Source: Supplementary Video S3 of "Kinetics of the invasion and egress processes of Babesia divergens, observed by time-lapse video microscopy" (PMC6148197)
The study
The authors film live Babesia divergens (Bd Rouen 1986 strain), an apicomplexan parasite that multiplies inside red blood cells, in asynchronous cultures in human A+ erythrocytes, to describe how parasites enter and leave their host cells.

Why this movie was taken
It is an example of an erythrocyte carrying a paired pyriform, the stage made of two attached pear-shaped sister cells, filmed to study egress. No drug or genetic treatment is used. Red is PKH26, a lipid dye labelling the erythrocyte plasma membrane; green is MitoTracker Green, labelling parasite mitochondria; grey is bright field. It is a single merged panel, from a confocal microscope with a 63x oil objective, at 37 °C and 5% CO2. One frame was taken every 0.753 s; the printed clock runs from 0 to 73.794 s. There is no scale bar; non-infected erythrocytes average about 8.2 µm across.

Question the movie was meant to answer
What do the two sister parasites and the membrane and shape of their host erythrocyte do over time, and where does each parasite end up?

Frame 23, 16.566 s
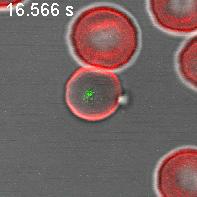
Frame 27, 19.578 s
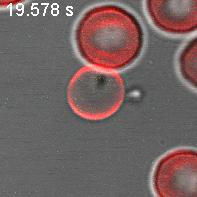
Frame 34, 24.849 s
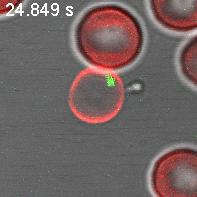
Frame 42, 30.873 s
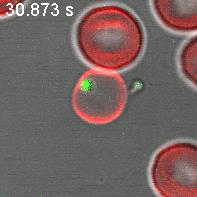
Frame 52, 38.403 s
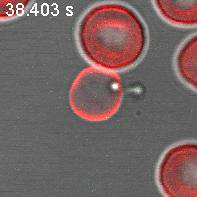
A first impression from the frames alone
One sister leaves, yet the emptied host still confines the other for the rest of the movie. Frames: from 16.6 s one parasite lies outside, the PKH26 ring shows no resolvable gap, and the other parasite reaches the inner face of the membrane several times without crossing before 73.8 s. Inference: the exit site reseals, collapses to a slit, or lies out of plane, so the second sister cannot simply follow and may need her own breach. Leak of haemoglobin and passage of a parasite would then be separate events. Other work cited in the notes agrees: permeabilised B. divergens hosts keep an intact skeleton. This movie adds a wild-type pair in which one sister crosses and the other does not.

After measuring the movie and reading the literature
One parasite escapes; its sister stays trapped inside
After one of two sister Babesia parasites leaves a red blood cell, the other keeps moving inside the emptied cell for almost a minute without getting out, an outcome the source paper already describes and counts.

What happens. Two sister Babesia divergens cells sit in one human red cell (1 pair). One crosses the edge at about 16 s and is outside from frame 23; the other is inside the membrane outline until 73.8 s, about 57 s later (frames sampled by eye). She is not inert: median apparent speed is 0.8 um/s, and she is near the wall in 62% of frames, including on the side where her sister left (frames 38, 48-55 with breaks, 71-77). The tracker searched only inside the ghost, so confinement rests on the images. The observation is confirmed.

Is the host closed? What would settle this, a volume view with tracer dyes, does not exist here. The ring never falls below 0.48 of its local brightness; synthetic cuts at one position fall to 0.40 for 0.3 um and 0.16 for 0.5 um. So no in-plane opening of half a micrometre or more is seen, leaving out the quarter against the neighbour. But the S8 ghost, crossed by two parasites, also looks unbroken. An unbroken ring therefore does not explain why this sister stayed, nor separate resealing from a slit or a hidden hole.

Other movies. Retention occurs in 2 of 4 scorable movies: S5 and S7. In S8 and S13 both leave; S4 is out of focus. A later sibling clearly uses a new site in S8 only; the paper says S7 siblings used the same side within about 4 s, and S13 looks the same-sided. That opposes a rule of one hole per parasite.

Explanation. The best account for this pair is incomplete egress: the host membrane stays largely whole and the second sister fails to force a passage. Retention is seen; leakiness, closure and the need for force are inferred. Elsewhere, cytochalasin D parasites permeabilise the red cell without escaping, and that cell stays intact, so leak and passage were already known to be separable. A defective sister, a hidden hole, a blocked exit, or a later exit (up to 101 s in paired pyriforms) remain open.

Novelty. The authors report this outcome from this movie: the Fig. 3a legend says the other merozoite remains within the host cell. They cite Video S3 for retention, plot retained fractions in Fig. 5, and give 27.8% of the load for paired pyriforms. Figs 4 and 6 were read by legend only. What is left, a fast-closing exit, is an untested idea. Real but ordinary; scored low.

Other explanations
(1) A hole persists out of plane or behind the neighbour contact and is not found. For: single plane, excluded quarter. Against: exit was at the equatorial right edge; ghost rotation not measurable. About 0.2. (2) The first sister stays attached and blocks the site. For: pointed end toward the ghost to about frame 72. Against: the second does not exit in the about 20 s afterwards; attachment not resolved. About 0.1. (3) The retained sister is defective, as the paper suggests for some. Against: she moves; force and secretion untested. About 0.2, may combine. (4) She leaves after 73.8 s: not excluded; longest paired-pyriform egress in the paper 101 s. (5) The sister is really above or below the ghost: under 0.05; by eye she remains within the outline while focus varies, but no z data.

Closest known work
Nearest: PMC6148197 (source; opened): same movie, same outcome, with frequencies. Left as new: only the ring-gap and wall-contact numbers, and an untested reclosing idea. PMC12872469 (passages opened): phalloidin shows the permeabilised B. divergens red cell remains intact; cytochalasin D parasites permeabilise but do not escape, so leak and passage are already separated. Differs: drug-treated, induced egress; no reclosing between sisters in the passages read. PMC7565898 (keyword passages opened): life-cycle imaging; no reclosing exit in those passages. PMC5612957 (abstract opening only): heparin traps P. falciparum merozoites inside perforated red cells. PMC10002801: preprint of PMC12872469, not opened.

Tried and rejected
Ring continuity as proof of resealing: rejected, S8 gives the same result after two exits. 'Second sister always needs her own hole': rejected (S7, apparently S13). Ring fits for S13 and for S8 frames 12-14 and 25-28 were unreliable and not used; S13 judged by eye. Circle fits during the invagination poor, unused. Outside-object detections at -50 to -79 degrees in a check came from the neighbour's halo, discarded. Haemoglobin loss not isolated: interior grey falls from about 122 to 87 by frame 22, then rises to about 100, in a merged image with focus change; leak before passage is therefore not shown here.

